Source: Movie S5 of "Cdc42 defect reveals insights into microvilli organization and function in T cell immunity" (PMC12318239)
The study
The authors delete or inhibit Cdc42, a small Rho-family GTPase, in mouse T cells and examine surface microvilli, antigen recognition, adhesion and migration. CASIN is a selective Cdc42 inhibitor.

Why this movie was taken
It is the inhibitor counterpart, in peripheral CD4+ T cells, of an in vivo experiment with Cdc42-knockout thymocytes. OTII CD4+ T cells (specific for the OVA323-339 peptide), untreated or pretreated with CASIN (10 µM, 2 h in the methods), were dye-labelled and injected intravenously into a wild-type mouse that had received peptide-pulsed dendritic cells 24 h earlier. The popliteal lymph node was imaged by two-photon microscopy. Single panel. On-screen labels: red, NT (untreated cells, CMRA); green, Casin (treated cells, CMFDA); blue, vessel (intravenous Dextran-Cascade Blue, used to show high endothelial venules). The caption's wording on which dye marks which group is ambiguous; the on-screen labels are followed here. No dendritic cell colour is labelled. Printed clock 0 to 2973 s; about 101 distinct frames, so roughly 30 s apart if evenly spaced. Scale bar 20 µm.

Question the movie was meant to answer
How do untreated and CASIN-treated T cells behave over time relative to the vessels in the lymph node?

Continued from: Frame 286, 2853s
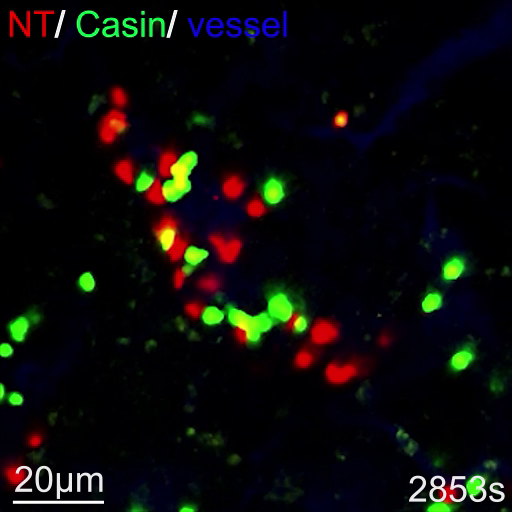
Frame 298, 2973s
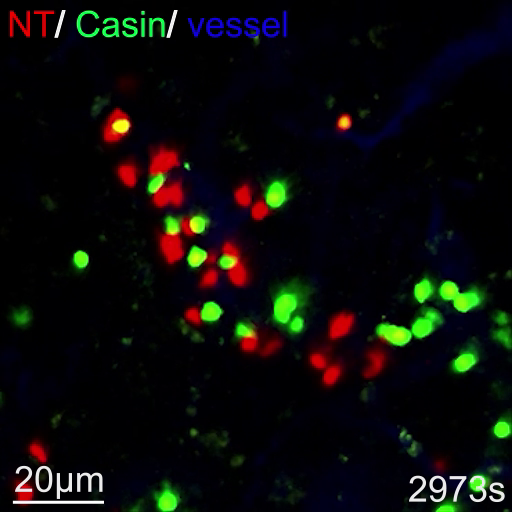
The latest CASIN-treated pulse clears within one sample, and the presumed HEV again keeps only a few cells. By 2893 s both chains break up. One treated body remains near the branch mouth and creeps about 5 µm downstream, and one stays on the capillary beside the edge venule. A new mid-vessel chain at 2913 s shrinks to a single cell by 2973 s. In the last sample treated bodies crowd the far-side dextran patch downstream, so their arrest cannot be judged.

Held cells of both groups still crawl. A lobed untreated body downstream splits, and one part shifts about 6 µm to meet a dimmer neighbour. A treated body leaves its partner and overlaps an untreated cell about 7 µm away. At the top, an untreated cell dims again, so exit stays unresolved.

Overall, both groups arrest and crawl along the vessel wall. Repeated treated pulses probably reflect less efficient capture, but cell input is unknown. CASIN was given beforehand and is reversible on washing, at least in platelets (PMC8222210), so some cells may have regained Cdc42 activity.

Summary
In a lymph node, T cells leave blood by rolling, arresting and crawling on high endothelial venules (HEVs), then crossing the wall. This movie shows arrest and crawling along a dextran-filled vessel that is probably an HEV. At 0 s, one untreated cell sits by a fine capillary. The first untreated cell holds in the central vessel by 150 s, and a CASIN-treated cell holds for over four minutes by 631 s. Treated pulses arrive around 180, 691-811, 1021, 1381, 2102, 2342 and 2853 s. Most bodies clear within one or a few samples, and a few stay. Held cells of both groups crawl, often at 2-5 µm/min, meeting and separating without lasting bonds. By 1652 s most of them outline the starting edge of the dextran column to within about 2 µm, so they are at the wall, on, in or just beneath the endothelium. By 1922 s untreated cells crowd the upstream wall; by 2973 s both groups have accumulated, with a last treated crowd at the far-side dextran patch. Dextran fades strongly, and no wall crossing is resolved.

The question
The movie answers this partly. Both groups accumulate, arrest for minutes and crawl along the vessel, so CASIN pretreatment abolishes neither arrest nor motility (631, 901, 1922 and 2973 s). The groups cover similar areas of the central vessel near 1321 s; by 1922 s untreated cells cover about twice the treated area, and still about 1.6 times near the end. Of new bodies detected there, 34 of 62 treated and 16 of 54 untreated are gone by the next sample, an approximate count because crowded, crawling cells split and merge. This suggests less efficient capture or holding, but untreated arrivals also vanish (2012-2042 s), and cell input is unknown. In the companion knockout-thymocyte movie, wild-type cells cover roughly three to eight times the knockout area, so the imbalance here is milder; cell type, residual Cdc42 activity and input could each explain that. Sampling near 30 s cannot measure rolling, and one body may be caught repeatedly. Unlabelled dendritic cells prevent any conclusion about antigen contacts.

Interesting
1. Treated cells predominate around the far-side dextran patch, with few untreated cells there (1922, 2312 and 2973 s). One treated cell that held just upstream from about 1350 s is missing once a treated pulse passes (2072-2222 s), while its untreated neighbour stays. Treated cells may roll farther or hold less firmly; different supply or cell input could also explain it. Low confidence. Test by swapping dyes, normalising for input, and tracking rolling distance at video rate with an HEV marker.

2. Cells of both groups crawl toward and past one another, some apparently against flow (1702-1922 and 2252-2292 s). Shared adhesive or chemokine-rich patches could guide them. Some may already be under the endothelium, where T cells crawl at similar speeds in other nodes (PMC9715433). Crawling is moderately certain; guidance, flow direction and side of the wall are not. Test with flow tracers, endothelial and pericyte labels, CCL21 and ICAM-1 labelling, and LFA-1 or CCR7 blockade.

3. The untreated cell beside the fine capillary stays there through most of the movie, then shifts about 20 µm between 2793 and 2823 s as another untreated body shows in the capillary. It may have been lodged and then released by flow. High confidence in the movement, low in the cause. Test with an endothelial label and fast volumetric imaging.

